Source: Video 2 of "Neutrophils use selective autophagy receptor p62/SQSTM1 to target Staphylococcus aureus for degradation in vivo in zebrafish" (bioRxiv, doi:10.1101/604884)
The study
The authors infect living zebrafish larvae with S. aureus and image neutrophils to ask where the bacteria lie inside these cells, and how the autophagy proteins Lc3 and p62 behave during infection.

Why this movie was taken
It is one of two fast recordings of infected neutrophils in the p62 reporter line. Tg(lyz:eGFP-p62)i330 larvae express GFP fused to p62 (green) in neutrophils, from the lysozyme C promoter; the larvae carry no p62 mutation or knockdown. They were injected with 1500 cfu of S. aureus expressing mCherry (red) at 2 days post fertilisation and imaged live at 3 hours post infection in the caudal hematopoietic tissue, by spinning disk confocal. Single merged panel. Images were taken as fast as possible, about every 0.8 s, for up to 3 min; this file has 28 frames and no printed clock. Scale bar 6.30 µm. The legend mentions a white arrow, but none is visible in the first or last frame.

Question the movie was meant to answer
How is GFP-p62 distributed in an infected neutrophil, and where is it relative to the bacteria over time?

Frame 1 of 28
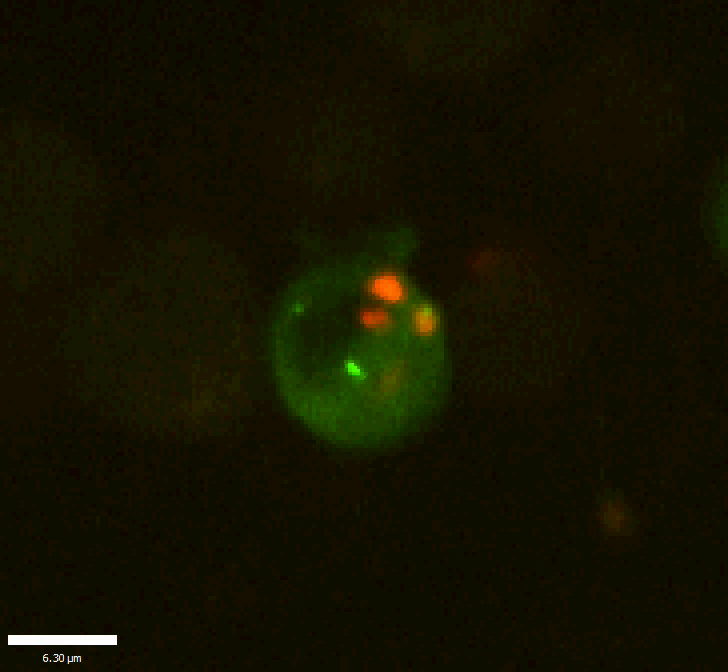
A neutrophil in the caudal haematopoietic tissue has already engulfed S. aureus, 3 hours after infection. Neutrophils normally take bacteria into phagosomes and attack them with oxidants and granule contents, but some staphylococci survive and may damage the vacuole or reach the cytosol. From other work, p62 binds ubiquitinated cargo, self-assembles into clusters and links cargo to Lc3 on autophagic membranes; in infected zebrafish neutrophils it gathers as puncta on bacteria or apparent bacterial vesicles in about 60% of cells (PMC8078660). The recording asks whether GFP-p62 gathers on the bacteria or elsewhere.

The cell is rounded, about 10 µm across, with a faint short protrusion near the bacteria. Most GFP-p62 is spread through the cytoplasm, consistent with a soluble pool. It is low in a region several micrometres wide, which could be the nucleus or a spacious vacuole; no marker distinguishes them. One bright, slightly elongated punctum, roughly 1 µm long, at the edge of this region and a fainter one near the cell periphery are clear of mCherry, so they are probably p62 bodies or autophagic structures holding other cargo.

Three distinct mCherry bodies, single cocci or small clusters, lie on one side, with a dimmer, probably out-of-focus fourth deeper in the cytoplasm. The peripheral one has GFP-p62 signal overlapping its protrusion-facing end, stronger than mCherry spillover should give, so possibly local recruitment, though cytoplasm above or below could contribute. The brightest body, nearest the protrusion, has a weaker excess over its whole area, which saturated mCherry makes hard to interpret. The inner one has none.

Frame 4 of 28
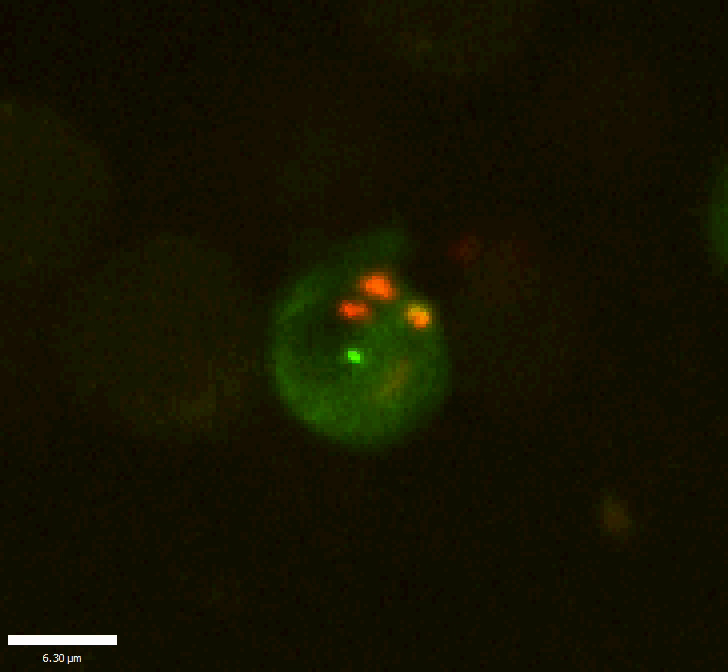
The neutrophil is moving its contents within an almost fixed outline, so the bacteria and p62 structures are being carried inside the cell. In about 2.4 s the inner S. aureus body shifts by roughly 1.3 µm, about 0.5 µm/s, while the two nearer the surface move less than half as far. Unequal steps like these fit cytoplasmic flow from a deforming cortex, motor transport, or a mixture; the protrusion beside the bacteria broadens and leans at the same time, which favours some flow.

The bright GFP-p62 punctum travels about 0.7 µm, separate from mCherry, and shortens from an elongated to a nearly round body, as a rod tipping toward the viewer would. It moves in a different direction from the inner bacterium, so the two are probably not tethered. The fainter punctum blurs into the cytoplasm, more likely leaving focus than dissolving.

On the peripheral bacterium, the p62 overlap travels with it and now covers most of the body, still strongest toward the protrusion, as its mCherry sharpens. That modestly strengthens the case for attachment. The weaker excess on the bacterium nearest the protrusion is fading. The inner bacterium now sits further over the p62-poor region's former edge, but that region is also changing shape, so its identity remains open.

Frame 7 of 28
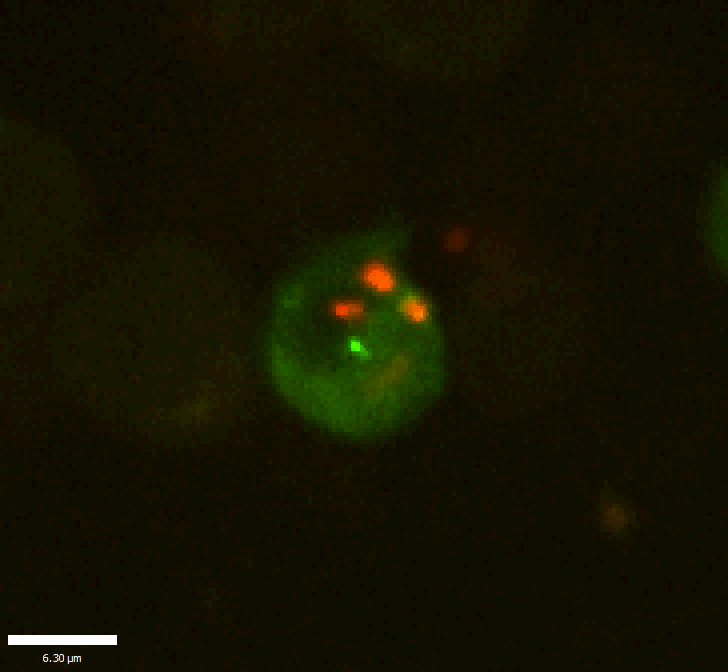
The neutrophil is now shifting as a whole while its contents move only modestly within it. Over about 2.4 s the lower cell margin, the two S. aureus bodies nearer the surface and the bright p62 punctum all move roughly 0.4–0.5 µm toward the protrusion, so much of this displacement is shared. The inner bacterium is the exception, sliding sideways over the p62-poor region more slowly than before. It now resolves into a brighter and a dimmer lobe, probably two cocci turning in the focal plane.

The p62 punctum regains the short tail it showed at the start. Its small steps make motion blur unlikely; an elongated compartment or two joined p62 bodies, turning in and out of the plane, would fit. It remains clear of mCherry.

GFP-p62 stays on the protrusion-facing end of the peripheral bacterium, further favouring local association. The inner bacterium shows no excess, and the weak one over the bacterium nearest the protrusion has nearly faded although its mCherry is still bright. Any lasting recruitment may therefore be selective, perhaps reflecting vacuole damage, which this movie does not report.

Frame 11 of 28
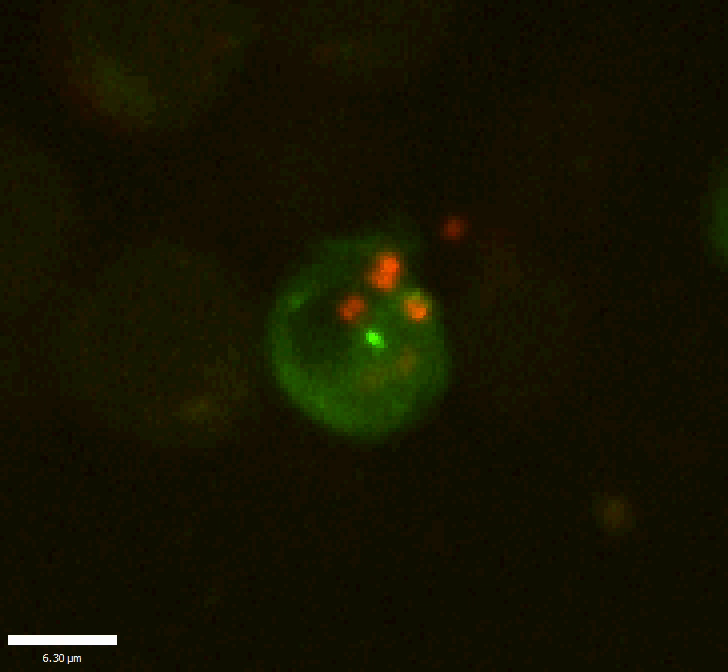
The neutrophil is turning and shuttling individual cargoes while its margin shifts only about 0.2 µm. The bright p62 punctum makes a brief run of roughly 1.4 µm in the first 1.6 s, then nearly stops. Its neighbours do not share that run, which favours motor-driven transport over bulk flow, though local flow remains possible. It ends nearer the peripheral bacterium but still about 3 µm away, without mCherry. Its tail disappears and returns, so it is probably an elongated or two-part body that turns.

The S. aureus body nearest the protrusion rotates through a large angle, and the inner one turns and looks shorter end-on, as doublets free to roll in the cytoplasm or in roomy vacuoles would. On the peripheral bacterium, which barely moves, the GFP-p62 overlap keeps to the side facing the protrusion and shifts along it; a small turning p62 patch fits, as does overlapping cytoplasm.

The fainter punctum sharpens again, supporting a focus change earlier. The deep mCherry streak resolves into two dim spots, so it was probably more than one body.

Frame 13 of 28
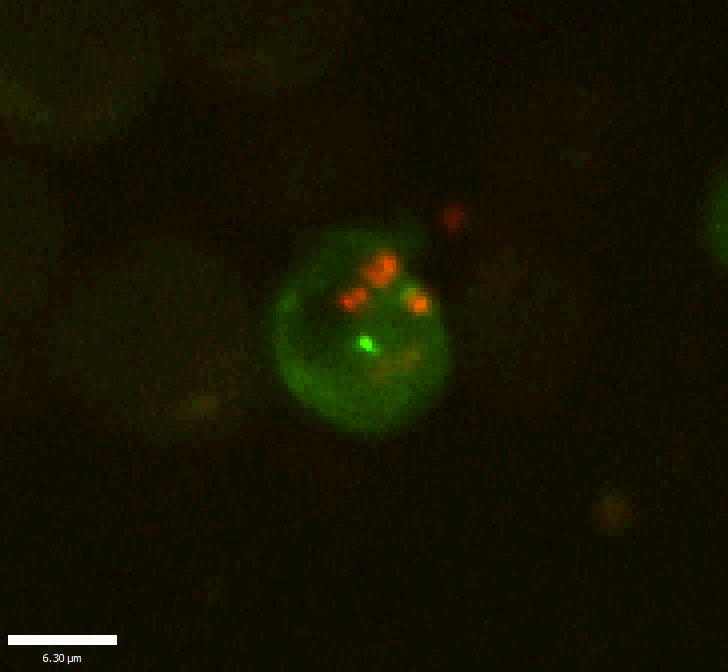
The neutrophil is creeping toward its protrusion again, while its bright p62 punctum moves the other way, away from the S. aureus. Over about 1.6 s the cell body and the peripheral bacterium advance together by roughly 0.35 µm, and the inner bacterium by about 0.6 µm, so much of the inner one's step is shared with the cell. The punctum instead travels about 0.5 µm deeper into the cell, nearly 0.9 µm relative to the cell body. It is now nearly 4 µm from the peripheral bacterium, so its previous run was not sustained delivery toward it. Movement against the cell's own shift fits motor-driven transport, although a circulating cytoplasm could also produce it.

On the peripheral bacterium, GFP-p62 draws into a compact spot at one end, partly extending beyond the mCherry, after pivoting around its protrusion-facing side. This favours an attached p62 patch or adjoining p62-positive compartment over chance cytoplasmic overlap, without showing whether the bacterium is enclosed.

The inner bacterium again shows two lobes, supporting a rolling doublet. The other bright bacteria still lack a comparable cap, so any p62 recruitment remains selective.

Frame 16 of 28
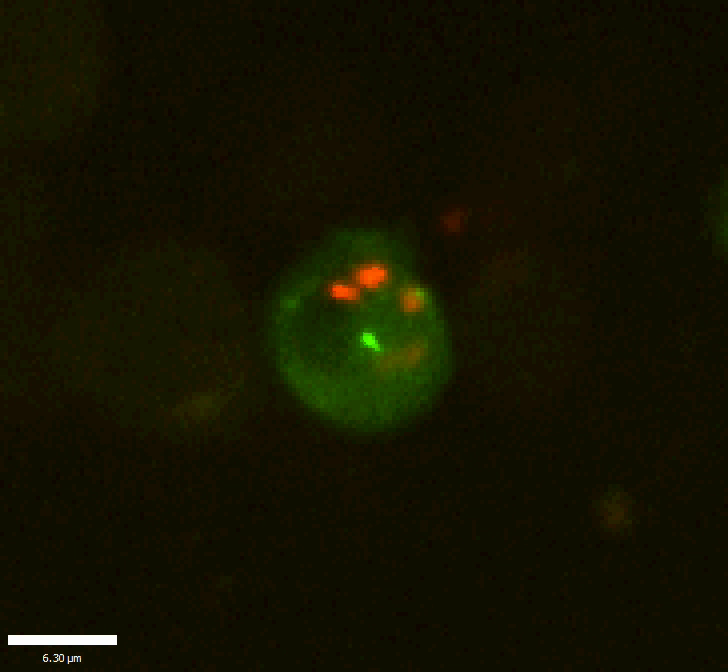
The neutrophil is bringing two S. aureus bodies together while its bright p62 punctum almost pauses. Over about 2.4 s the inner bacterium and the one nearest the protrusion each move roughly 0.6–0.7 µm, both partly in the same direction, and their centres close from about 2.4 to 1.9 µm. They briefly line up as a chain, then the inner doublet tilts away and a gap returns, so this looks like close passage rather than lasting attachment or vacuole fusion. GFP-p62 fills out the margin beyond them as the protrusion base broadens, so local cytoplasmic flow probably contributes.

On the peripheral bacterium, the GFP-p62 spot swings from the inward, protrusion-facing end to the side facing the cell margin, while the mCherry body becomes rounder and dimmer. A p62 patch turning with the bacterium fits best, though a separate compartment sliding around it would look similar. The neighbouring pair brightens, probably entering focus, yet still shows no p62 cap.

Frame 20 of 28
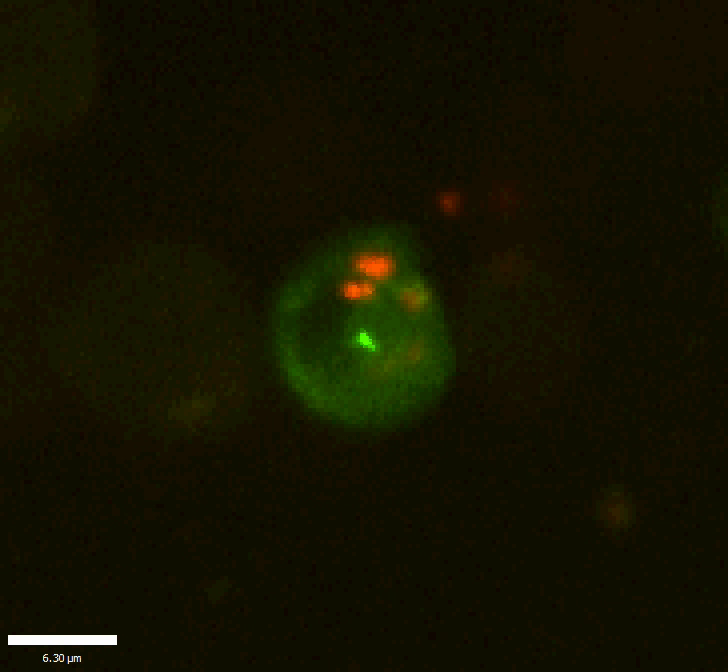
The neutrophil is keeping the two central S. aureus bodies together as they rearrange, so my earlier reading of a close passage looks premature. The inner doublet slides about 0.8 µm beneath its neighbour over roughly 3 s while that neighbour moves about 0.5 µm toward the protrusion. Their centres end about 1.7 µm apart, but a thin gap persists. A shared flow or two vacuoles pressed together could explain this, and neither has gained GFP-p62.

The bright p62 punctum jumps about 0.7 µm toward these bacteria in 0.8 s, then reverses and nearly stops. The bacteria do not share the jump, which favours back-and-forth motor transport over bulk flow, and argues against directed delivery.

On the peripheral bacterium, GFP-p62 spreads back across the protrusion-facing side, then lies on the side facing the cell margin again, weakening as the mCherry dims. Parallel loss of both signals fits a p62-marked bacterium leaving focus, and supports lasting association. The deep bacteria also dim, so focal drift is likelier than killing within seconds.

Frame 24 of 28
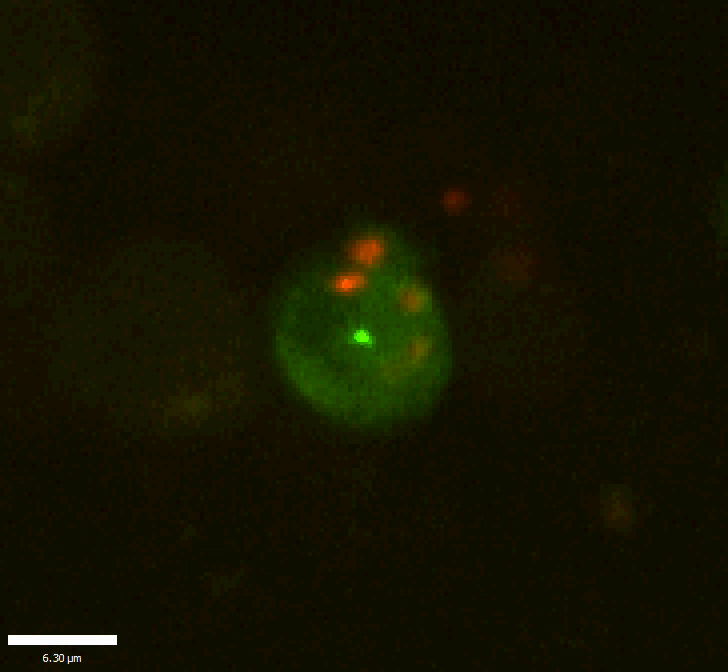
The neutrophil is moving its two central S. aureus toward the protrusion while GFP-p62 signal fills much of the formerly p62-poor region. Over about 3.2 s the bacterium nearest the protrusion travels roughly 1 µm into its base and the inner one follows by about 0.7 µm, a shared direction that fits flow into the protrusion. The clearly p62-poor area shrinks to about half. A nucleus turning out of the plane, or a spacious vacuole moving or collapsing, would both fit. The bright p62 punctum stays nearly parked, moving about 0.3 µm, so any flow is local. It draws in its tail, consistent with an elongated body turning.

The bacterial pair spreads from about 1.7 to 2.1 µm apart, which weakens the idea of vacuoles firmly pressed together and argues against fusion. Neither gains a p62 cap.

The leading bacterium dims and rounds as the deep bacteria brighten. Cell tilt or independent depth changes therefore fit better than the uniform focal drift I suggested, and killing remains unlikely. On the peripheral bacterium, GFP-p62 on the side facing the cell margin falls to little more than the surrounding cytoplasm while the mCherry is also dim, so persistence is hard to judge here.

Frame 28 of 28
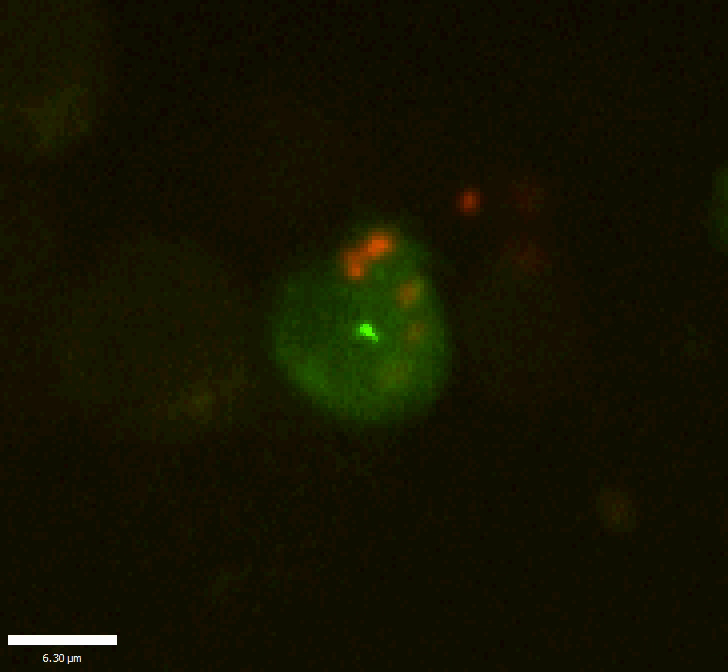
The neutrophil packs its two central S. aureus together at the protrusion base, the inner one catching up with the leader. Over about 3.2 s the inner doublet moves roughly 1.1 µm and the leader 0.6 µm, closing their centres from about 2.1 to 1.6 µm. The doublet also turns through roughly a right angle, and the gap fills with mCherry. Contact, overlap in depth or a shared vacuole could explain this; without a membrane marker, fusion, which I argued against earlier, stays open. Continued flow into the protrusion probably helps bring them together.

The bright p62 punctum drifts only about 0.4 µm and re-extends its tail, again fitting an elongated body that turns. It remains about 3 µm from the nearest bacterium in focus. The p62-poor region partly reopens, then is almost filled at the end; such back-and-forth within seconds fits a structure turning through the plane better than steady shrinkage.

GFP-p62 shows again beside the margin-facing, protrusion-facing side of the peripheral bacterium, then is faint in the last frame, while the central pair has no cap. Over these seconds, p62 is therefore mostly diffuse, with one mobile bacteria-free body and probable association with one bacterium, not general recruitment.

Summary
Neutrophils engulf S. aureus into phagosomes. In zebrafish neutrophils these phagosomes acquire Lc3 early and can become spacious, while p62 forms puncta on bacteria or apparent vesicles, less often with heat-killed bacteria, suggesting it follows vacuole damage or escape (PMC8078660). This movie covers about 22 s, 3 hours after infection, so it shows cargo movement within an established infection, not uptake or clearance. The neutrophil stays rounded with a changing protrusion and creeps about 1.4 µm toward it. Most GFP-p62 remains diffuse. One bright p62 body, free of bacteria, makes a brief run at about 5–6.5 s and a short jump and return at about 12–14 s, and otherwise mostly drifts with the cell, probably through intermittent motor transport. One peripheral bacterium carries GFP-p62 on its protrusion-facing end, compact at about 10 s, then mostly on its margin-facing side, fading as its mCherry dims. Two central bacteria turn, separate and approach, then meet at the protrusion base by about 22 s, probably helped by cytoplasmic flow. They gain no p62 cap.

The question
Partly answered. GFP-p62 is mainly cytoplasmic, with one bright body that stays clear of mCherry throughout (frames 1, 7, 13, 20 and 28) and ends about 3 µm from the nearest bacterium in focus. A fainter punctum comes and goes, probably with focus. One bacterium has overlapping or adjoining GFP-p62, beyond what mCherry spillover explains, in frames 1, 7, 13 and 20, most convincingly in frame 13, where it forms a compact spot partly beyond the mCherry. It is near cytoplasmic level around frames 21–25, clearer in 26–27 and faint in 28. The inner bacterium has none; the one nearest the protrusion has a weak excess that fades by about frame 8 and may be partly spillover. Association therefore appears selective and lasts at least about 15 s. The legend places the p62-marked S. aureus in the cytosol, but a single plane cannot separate attachment from overlap in depth, and nothing marks vacuole membranes, ubiquitin or Lc3.

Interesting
First, GFP-p62 shifts around the peripheral bacterium (frames 7, 13 and 20). This could be a patch turning with the bacterium or a compartment sliding around it. I am moderately confident they are associated, but not of the mechanism. Fast volumes with Lc3, ubiquitin and galectin reporters would test for local vacuole damage.

Second, the p62-poor region, about 14 µm² until frame 13, narrows to about 9 µm² by frames 16–20, halves again by 24, partly reopens in 26–27 and is nearly filled in 28. The nucleus turning out of the plane fits this flicker; a spacious vacuole moving or shrinking is the alternative. In the companion recording, a neutrophil with no visible bacteria also has a large p62-poor space and bright mobile p62 bodies, so neither need contain bacteria. A nuclear marker and a membrane or fluid-phase marker would decide.

Third, an mCherry body outside the visible neutrophil moves nearly 4 µm between frames 1 and 20, and from frame 20 to 28 it and two fainter bodies beside it shift together by about 1.2 µm. S. aureus cannot swim, so one unlabelled phagocyte carrying all three is plausible; fluid or tissue movement could also carry them. Confidence is low to moderate; a macrophage reporter and a neutrophil membrane marker would help.

